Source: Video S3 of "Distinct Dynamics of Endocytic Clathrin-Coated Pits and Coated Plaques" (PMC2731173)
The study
The authors film fluorescently labelled clathrin structures on the free (top) and adherent (bottom, coverslip-facing) surfaces of several cultured mammalian cell types. They measure how long individual structures last, how bright they are and how they move, and test the role of actin and other proteins.

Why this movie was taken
It is part of the basic description of clathrin at the bottom surface of untreated Swiss 3T3 mouse fibroblasts. It is a zoomed region of a larger movie (Video S2). The cells stably express clathrin light chain a fused to DsRed (LCa-DsRed), shown in greyscale; brighter means more labelled clathrin. Clathrin is also found on mobile endosomes inside the cell. Single panel, spinning disk confocal, 100 ms exposure, one frame every 5 s, 68 frames (about 340 s). No scale bar or clock is visible in the frames supplied. Numbered circles are added by the authors to point out chosen structures.

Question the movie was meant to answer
How do individual clathrin structures at the adherent surface behave over time, in brightness, duration and position, and how do they compare with one another?

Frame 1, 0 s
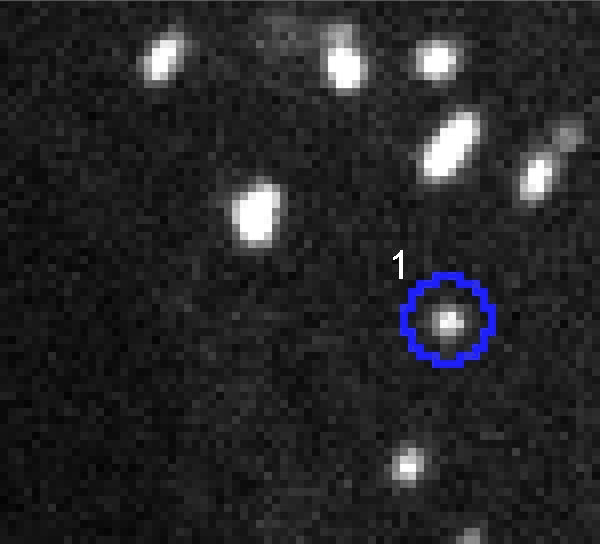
The fibroblast is gathering clathrin into discrete patches on the membrane it presses against the coverslip, and these patches already differ widely in how much clathrin they hold. In mammalian cells generally, adaptors such as AP-2 bind PI(4,5)P2 and cargo receptors, then recruit clathrin triskelia, which polymerise into a lattice. As the membrane curves into a pit, dynamin cuts the neck, and Hsc70 with auxilin strips the coat from the freed vesicle. A typical pit completes this in about a minute. Adherent surfaces can also carry larger, flatter, longer-lived lattices, often called plaques, whose internalisation has been linked to actin.

LCa-DsRed reports local clathrin content, so a structure's rise, persistence and loss will show which route it follows. Here, several structures are bright and broad or elongated, with their centres saturated in the display, consistent with large lattices or with several coats too close to resolve. The circled structure 1 is a dimmer, compact, round spot, as is another nearby, probably each a single small coat. Fainter signals beside some of the large structures could be smaller coats or clathrin-bearing endosomes. One frame cannot reveal age, so structure 1 could be growing, mature or already losing its coat.

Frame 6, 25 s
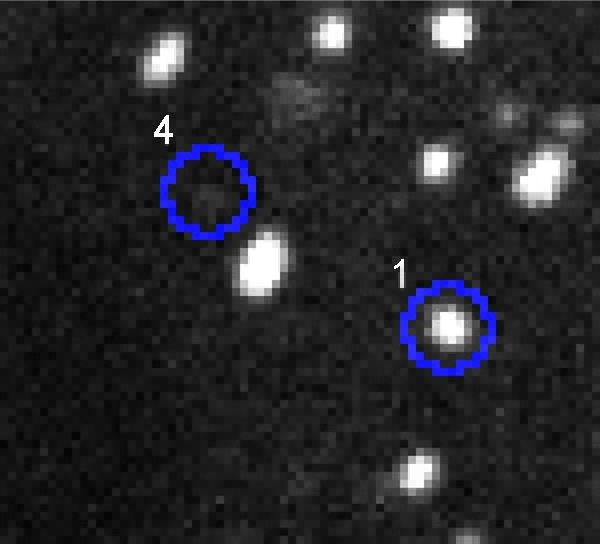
Structure 1 is still assembling: its LCa-DsRed signal rises steadily over 25 s while it stays compact and almost fixed, as expected if triskelia are joining a single lattice anchored to membrane and cargo. That makes it a growing coat at 0 s, not a shrinking one. At the newly circled site 4, clathrin is barely above background, so this is probably a nascent coat, though the signal is too weak to prove it.

The brightest structures behave differently. The one nearest site 4 shifts by nearly two of its own radii toward the lower cell region, mostly after 15 s, changing outline as it goes. Another becomes two-lobed at 20 s, and by 25 s one lobe has left, leaving a compact spot. Loss within one 5 s interval could be departure from the focal plane, movement to the brighter neighbour, which gains signal from 15 s, or uncoating. A rigidly anchored plaque now looks less likely for the travelling structure; a clathrin-bearing endosome would move like this, but so would a surface lattice on membrane that is being displaced. The nearly stationary elongated structure at the upper left could still be a lattice.

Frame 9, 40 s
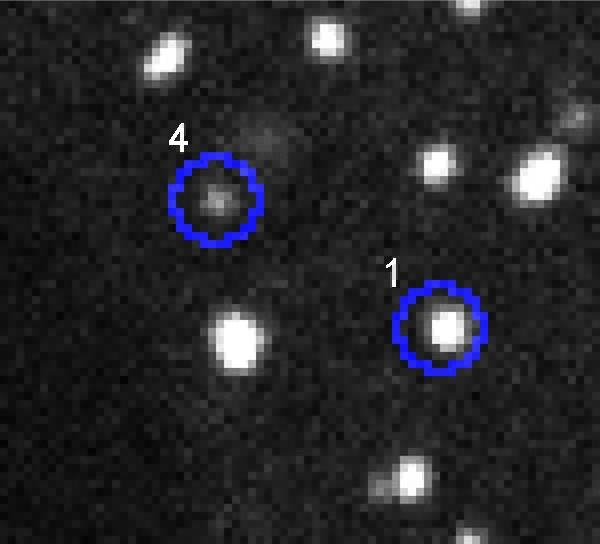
The cell is now clearly building a new clathrin coat at site 4. LCa-DsRed climbs from near background at 25 s to a distinct, compact spot by 35 s and holds to 40 s, with almost no lateral movement. This supports the nascent-coat reading: triskelia are probably joining a lattice held in place by adaptors and cargo. An endosome rising into focus is less likely, though not excluded. Structure 1 stays put and brightens slightly at most; its centre is saturated, so further growth could be hidden.

The large travelling structure makes its longest step between 25 and 30 s, then slows to a near halt and rounds up by 40 s, having moved about four of its own radii from where it began without losing clathrin. A transported endosome pausing on its cytoskeletal track would do this; so would a lattice carried by a brief local pull on the cell cortex. The bright structure at the top shifts abruptly by 30 s until only its edge remains in the field, so it too is mobile. A faint spot beside the lowest bright structure moves away and back, suggesting another small endosome rather than a fixed coat.

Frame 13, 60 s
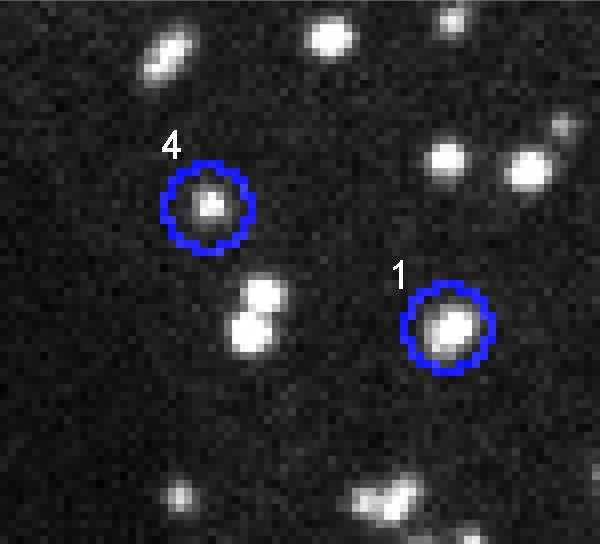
The coat at site 4 is still growing: LCa-DsRed rises in small steps from a dim spot at 40 s to a bright, compact one at 60 s, with only slight drift. Some 35 s of gradual gain at a nearly fixed site strengthens the case for triskelia joining one lattice. Structure 1 has now kept its clathrin for at least 60 s without any sign of uncoating. Its outline broadens and becomes less even by 60 s, perhaps from lattice growth or a second small structure alongside.

The large travelling structure elongates by 45 s, notches by 55 s and resolves into two bright bodies at 60 s, so my view of it as one endosome rounding up was too simple. An endosome may be dividing, or two overlapping clathrin structures may be separating; the images cannot distinguish these. The lowest bright structure changes from a compact spot to a branched, shifting cluster from 50 s, suggesting several mobile endosomes, or a tubulating one, rather than a rigid lattice.

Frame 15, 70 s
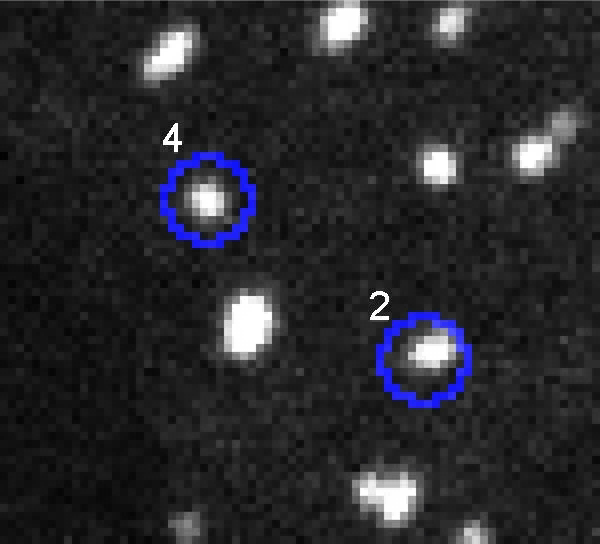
Structure 1 has ended its life at this site, and a neighbouring structure, now circled as 2, is left with most of the local clathrin. At 65 s, the uneven outline I noted at 60 s resolves into two spots, so a second structure alongside was the better reading. By 70 s, site 1 retains only a faint fringe, while site 2 has brightened sharply. After at least 65 s of LCa-DsRed signal, a loss within 5 s fits scission followed by rapid uncoating or inward movement. However, the simultaneous gain at 2 means clathrin-bearing membrane from 1 may have moved into or merged with it. The two together lose about a third of their signal, so a complete handover is less likely, although saturation could hide part of it and 5 s sampling cannot settle it.

Coat 4 keeps gaining clathrin, by about a tenth in each 5 s interval, so assembly continues. The two bright bodies that travelled earlier draw together into one oval at nearly the same place, so the division I raised at 60 s did not persist; touching or fusing structures, or one changing shape, would fit.

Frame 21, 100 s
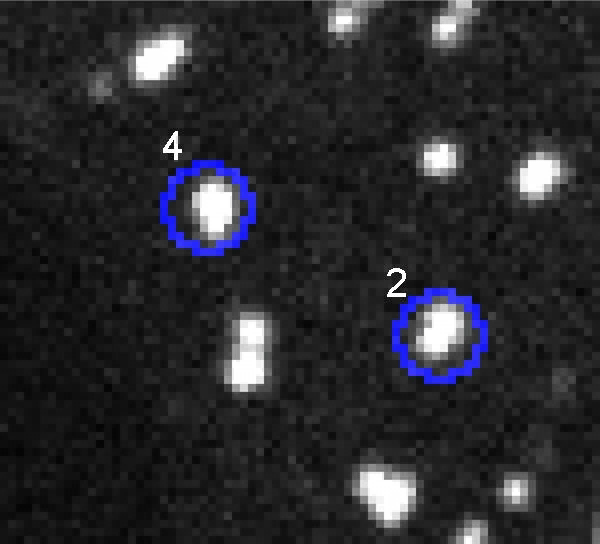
The coat at site 4 is still growing: its LCa-DsRed signal roughly doubles between 70 and 100 s even though its centre saturates, and it becomes elongated from about 90 s. The shape now exceeds a compact spot, so either the lattice is enlarging or a second coat is forming alongside.

Site 2 keeps its clathrin and gradually brightens while its long axis swings through a wide angle between 75 and 80 s. That is hard to reconcile with one rigid coat, and probably reflects neighbouring coats gaining and losing clathrin unequally, or a mobile structure joining.

Above site 2, the compact spot dims sharply by 75 s, then steadily recovers most of its signal in place by 100 s. Repeated budding from a persistent clathrin site would explain this; a brief focus change is less likely, because its neighbours do not dip and recover with it. The structure that travelled before 40 s rounds up, then becomes two-lobed again by 100 s, but it has stayed within about one body length since it stopped. Two abutting clathrin lattices on the adherent membrane therefore fit at least as well as endosomes. Faint, shifting signals near the upper left lattice fit passing endosomes.

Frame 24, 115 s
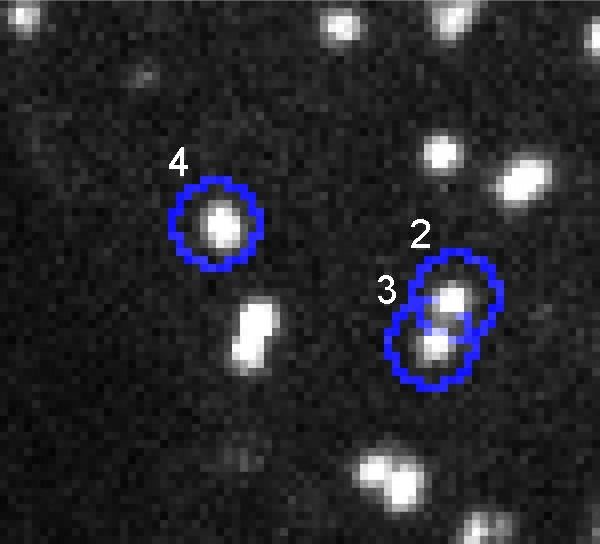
The clathrin at site 2 lengthens, then resolves by 115 s into two compact spots, 2 and 3. Each is smaller than the parent, so clathrin has been redistributed rather than simply lost. One lattice may have split, or two abutting coats moved apart. Since site 2 arose beside the vanishing structure 1, this clathrin-rich area seems able to generate structures repeatedly.

Coat 4 is largest at about 105-110 s, then loses clathrin by 115 s, mostly from its upper part. The compact remainder suggests that one portion budded and uncoated, or moved away, while the rest stayed.

The upper-left structure rounds up and shifts slightly from 105 s, then loses almost all its signal between 110 and 115 s. It had held and gradually gained clathrin for over 100 s at one place, so late internalisation of a long-lived lattice fits well; a bright spot appearing nearby at 115 s might instead be the same body moving off. The two-lobed structure below site 4 separates by 105 s and rejoins by 110 s without leaving its place, as expected of neighbouring lattices that touch. Above site 2, the spot keeps brightening in place, supporting regrowth.

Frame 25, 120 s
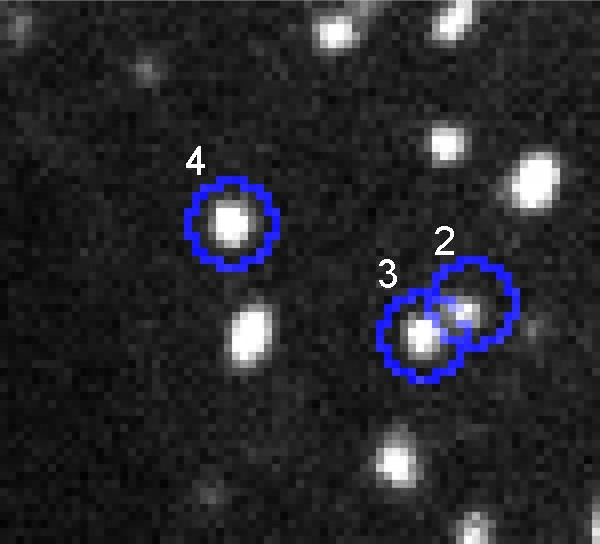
Clathrin is shifting unequally within the pair that came from site 2: coat 2 loses LCa-DsRed while coat 3 gains it, within 5 s. Coat 2 is probably starting to uncoat or move inward, as structure 1 did, while 3 keeps assembling. Clathrin passing directly from 2 to 3 is possible but not shown. The two also swing about each other with their spacing nearly unchanged, suggesting that they share a membrane patch or are pushed by local forces, perhaps from actin.

Coat 4 rounds up with no clear change in clathrin, so the part left after the loss at 115 s is still a persistent coat.

The lowest cluster goes from two bodies to one with a faint tail and loses much of its signal, so one member has uncoated or left focus. The two-lobed structure below 4 closes into an oval and dims, which suggests that it too has shed some clathrin. The bright spot in the upper-left corner fades sharply, so it was transient there, while the former upper-left structure remains only a faint remnant.

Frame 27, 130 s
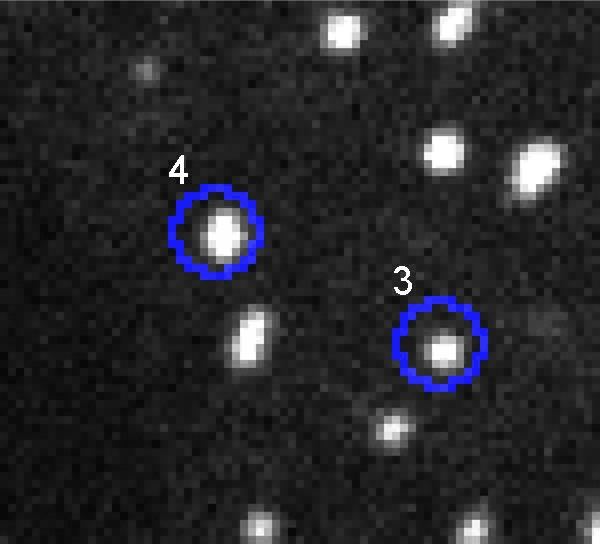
Coat 2 has finished its life: its LCa-DsRed signal, already falling at 120 s, is gone as a separate spot by 125 s, leaving coat 3 as the local survivor. This repeats the fate of structure 1, with rapid uncoating or inward movement after scission the likeliest cause, although merging with 3 remains possible. Coat 3 does not inherit an obvious clathrin gain. It dims, so my view that it keeps assembling now looks premature. At 125 s it trails a faint extension, and by 130 s a compact spot lies about one spot-width away on roughly that side. Coat 3 may have shifted, or the extension may have replaced it.

Coat 4 stays bright with slight drift, so its remaining lattice persists. The two-lobed structure below it sheds clathrin more slowly: it has lost nearly half its signal since 110 s without moving, a partial loss like the one at 4. The spot above the former site 2 brightens again, strengthening the case for regrowth. The body left from the lowest cluster moves toward site 3 and dims by 130 s, as a small endosome or a mobile coat might. A faint spot in the lower region brightens while changing position, more like an endosome moving through the focal plane.

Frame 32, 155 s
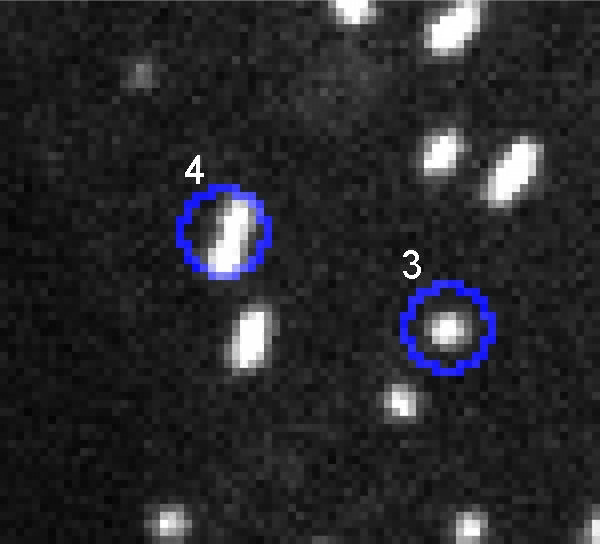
Coat 4 is spreading into an elongated clathrin structure. It is an oval patch at 130 s, lengthens from 145 s, and is a tilted rod by 150-155 s. It extends a little at both ends, so clathrin is probably being added around a surviving lattice rather than only where it was lost at 115 s. A second coat forming alongside, or a coat splitting as at site 2, would look the same; the signal spreads over more area and its total rises, although saturation hides the true amount.

The structure below 4 also regains part of the clathrin it shed before 130 s, without moving. Coat 3 dims and shifts slightly at 135 s, then regains LCa-DsRed by 145 s and holds it. The dimming at 130 s was therefore not the start of its disappearance. Renewed triskelion recruitment or a small move in and out of focus could explain this.

The compact body below 3, left from the lowest cluster, drifts toward 3, mostly after 135 s, but does not merge. The bright body at the top moves inward, then reverses and partly leaves the field, as expected of an endosome. The spot above former site 2 drops by about a quarter at 145 s and is already recovering by 155 s, a second dip and regrowth at one site.

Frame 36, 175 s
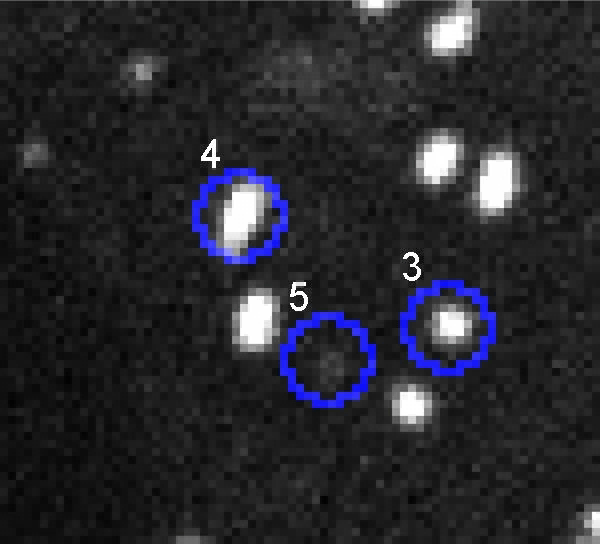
The cell may be starting a new coat at site 5, where a faint, diffuse LCa-DsRed patch rises just above background at 175 s. No stable signal precedes it there, so a passing endosome remains possible; gradual brightening in place would favour assembly, as it did at site 4.

Coat 4 is rearranging: by 160 s it has lost clathrin from its lower end while its upper end extends, shifting its centre upward. It then shortens further and partly elongates again by 175 s. Part of the lattice may have budded and uncoated while clathrin was added on the other side, though movement of the whole structure could contribute. Coat 3 stays put and gains modestly, supporting continued recruitment.

The body below 3 comes closest at 165 s, then retreats and brightens, so the two stay separate. The spot above former site 2 broadens and brightens through 165 s and holds, completing its recovery from the dip at 145 s. A compact spot near the lower edge vanishes by 160 s, through uncoating or departure from focus.

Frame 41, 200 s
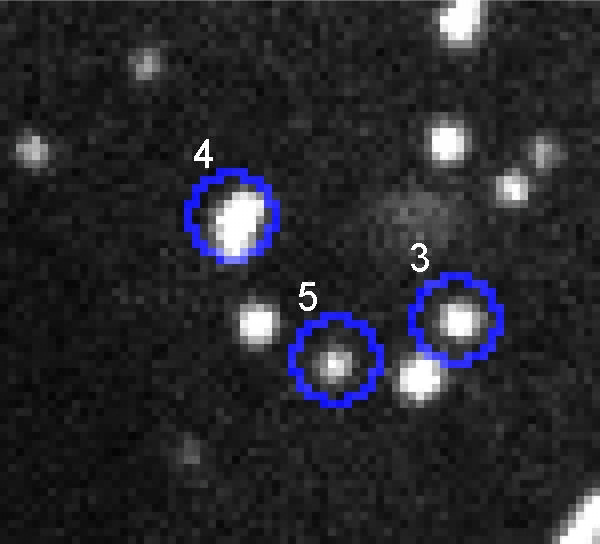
The cell is assembling a new coat at site 5: LCa-DsRed climbs from near background at 175 s to a distinct, compact spot at 200 s, almost without moving. This gradual gain repeats the start of site 4 and makes a passing endosome less likely. A faint spot at the far left edge also brightens nearly in place, so it may be another young coat.

Coat 3 holds its clathrin with slight drift, while the body below it jumps close by 180 s and stays alongside without clearly merging. Coat 4 remains large and broadens toward its lower end, so its clathrin persists beyond a typical single-pit lifetime.

Other structures lose only part of their clathrin. The elongated one between 4 and 5, the same long-lived body that travelled before 40 s, becomes a compact spot by 190 s. The one to the right of the spot above former site 2 shows a dim lobe leaving at 180-185 s and keeps shrinking until 195 s, with a slight gain at 200 s, and the spot itself drops by about a quarter at 200 s. Partial budding followed by uncoating would leave such remnants. Diffuse patches appearing briefly at 185 and 200 s are probably out-of-focus endosomes.

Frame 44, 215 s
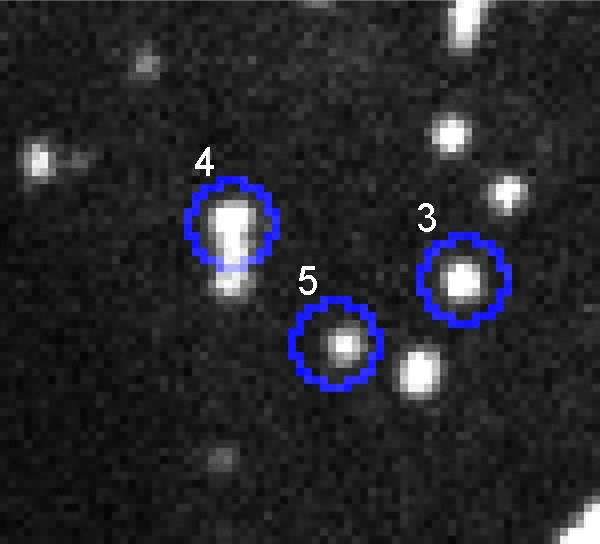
Structure 4 may be gaining a neighbour. It rounds up by 210 s, then at 215 s extends a dimmer lobe toward the compact spot between 4 and 5, just as that spot vanishes. The spot probably moved into contact with 4, about one spot-width away. Alternatively, it uncoated or left focus while 4 extended its own lattice. The spot is the last of the bright structure present since 0 s, so its clathrin lasted at least 210 s, far longer than one pit. Adjoining clathrin may therefore join as well as split, which complicates treating 4 as one long-lived coat.

Structure 3 jumps away from the body below it by 205 s, then nearly stops with its clathrin retained. That body scarcely moves, confirming that they never fused. Local cytoskeletal force or membrane motion could displace 3.

Coat 5 peaks at 205-210 s, then dims by 215 s. A diffuse signal alongside at 205 s, probably an endosome, may have inflated that peak, so disassembly is not established. The far-left spot keeps brightening with slight drift, supporting assembly, while the faint spot at far right fades almost to background by 215 s.

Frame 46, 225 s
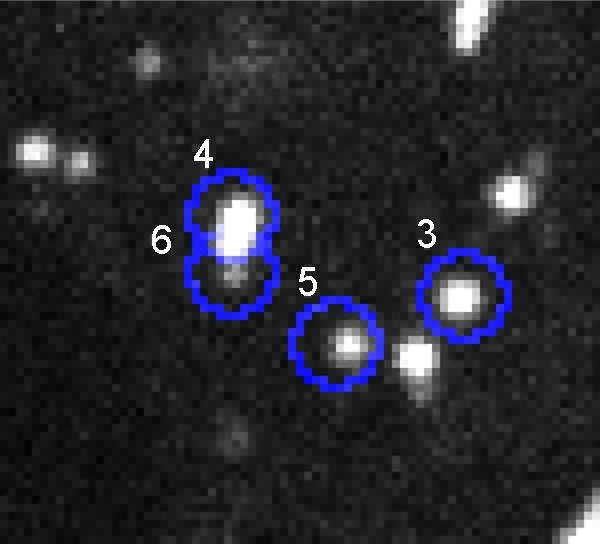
The spot above former site 2 has ended its long run: still compact and bright at 215 s, its LCa-DsRed is gone by 220 s and does not return by 225 s. Such abrupt, complete loss after repeated dimming and regrowth fits a final scission with rapid uncoating or inward movement. Departure of a clathrin-bearing endosome would look the same.

Structure 4 loses its lower lobe by 220 s, then condenses into a bright oval. The lobe I noted at 215 s was therefore not a lasting extension; it uncoated, left focus or was drawn into 4. A faint spot at newly circled site 6 appears close to its former position at 225 s, perhaps a nascent coat reusing that membrane or a remnant returning to focus.

Coat 5 recovers slightly by 220 s, so it is not disassembling. Coat 3 moves back toward the body below without merging, while a spot beside the far-left coat brightens nearly in place, consistent with assembly.

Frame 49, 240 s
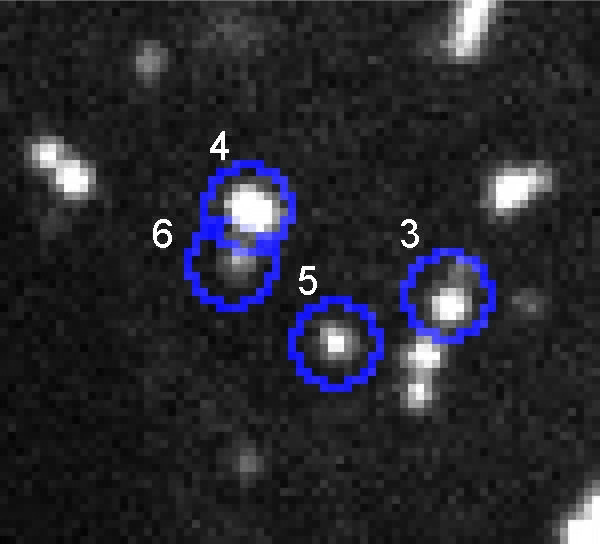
The body below coat 3 is giving rise to a second clathrin structure. Its faint tail at 225 s is a separate dim spot by 230 s, which brightens through 240 s and moves back alongside while the original body loses LCa-DsRed. Part of its lattice may have split away, as at site 2, with clathrin then shifting between the two. Independent assembly of a neighbouring coat is also possible.

Similar growth appears beside other structures. In the far-left pair, the newer spot gains clathrin steadily and outshines its partner by 240 s as the two draw together, which strengthens the case for assembly. The bright structure above and to the right of 3 extends a lobe where a faint spot had been.

Coat 4 tilts, then rounds up and shifts upward. Signal 6 persists but stays weak, moving slightly with 4, so a remnant attached to 4 remains as plausible as a nascent coat. Coat 5 holds its clathrin. Coat 3 shrinks somewhat by 240 s, too recently to call disassembly.

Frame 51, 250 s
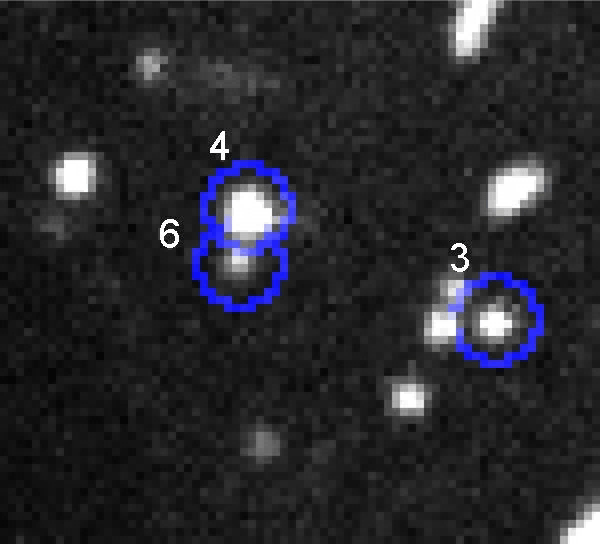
Coat 5 has completed a full life cycle as a single coat: still compact and bright at 240 s, its LCa-DsRed is gone by 245 s and stays gone at 250 s. Having assembled gradually from about 175 s at a nearly fixed site, it lasted roughly 65-70 s, close to a typical mammalian coated pit. Scission followed by uncoating or inward movement is the likeliest end. No neighbour brightens to suggest a merger, unlike at site 1.

Coat 3 instead moves away from its neighbours, mostly by 245 s, dims, then regains signal. A weaker spot left behind brightens slightly by 250 s, so a fragment may have split off and be recruiting clathrin, or a separate coat is assembling. The two bodies below also part, mainly because the upper one shifts by about one spot-width toward the place 3 has left; the lower one hardly moves and brightens as an independent structure.

The far-left pair becomes one compact spot, through merging or loss of the older member. Coat 4 persists, and signal 6 strengthens slightly.

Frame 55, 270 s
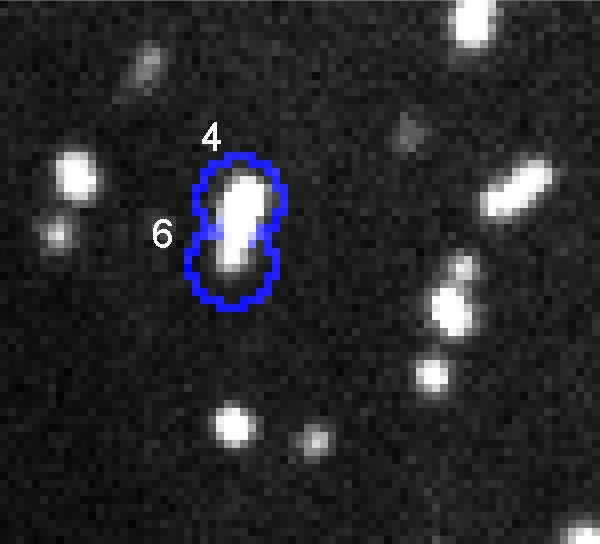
Coat 3 has reached its end, and coats 4 and 6 are joining. Coat 3 is gone as a separate spot by 255 s, just as its left-hand neighbour becomes larger and brighter without moving. This echoes the handover from structure 1 to 2: merging with the neighbour fits well, although uncoating of 3 while the neighbour recruited clathrin would look the same.

Coat 6 gains LCa-DsRed in place through 260 s, favouring an assembling lattice over a passive remnant. Coat 4 then lengthens toward it, and by 270 s the two form one continuous rod. They may have fused into one lattice, or fresh assembly may have filled the gap below the resolution limit.

Two faint spots, one beside the far-left coat and one in the lower region, brighten gradually and stay almost fixed, as expected of nascent coats. The latter's neighbour also gains strongly but shifts down and back, so a mobile coat or an endosome coming into focus are both possible.

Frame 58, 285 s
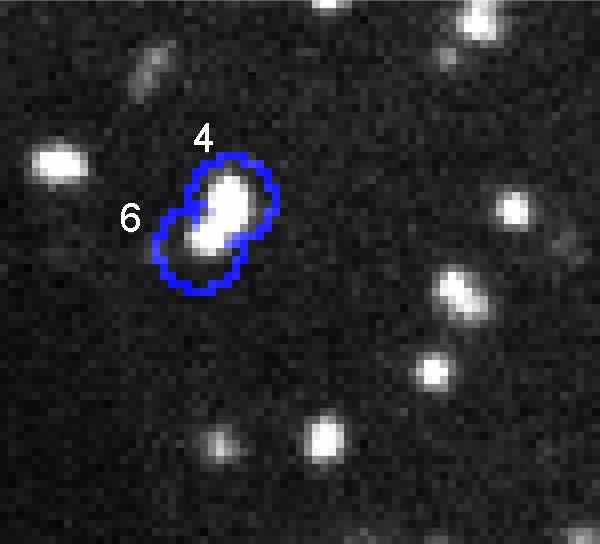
Coats 4 and 6 now behave as one connected clathrin structure, while several neighbours shed part of theirs. The lower end, 6, thickens by 275 s until it matches 4, then swings sideways between 280 and 285 s without detaching. This supports joining, although two abutting coats on the same patch of moving membrane would look alike; local actin forces could drive the bending.

The elongated structure at the right rotates by 275 s and resolves into unequal spots at 280 s. Only the brighter one remains at 285 s, consistent with part of a lattice budding and uncoating. In the pair below it, the upper spot gains LCa-DsRed as the lower loses it, then both close into an oval.

The lower-region spot brightens steadily nearly in place, supporting assembly, while its neighbour dims and moves away. The faint spot beside the far-left coat instead fades by 275 s and is gone by 280 s, as that coat shifts and lengthens. My nascent-coat reading there was premature: it may have aborted or merged.

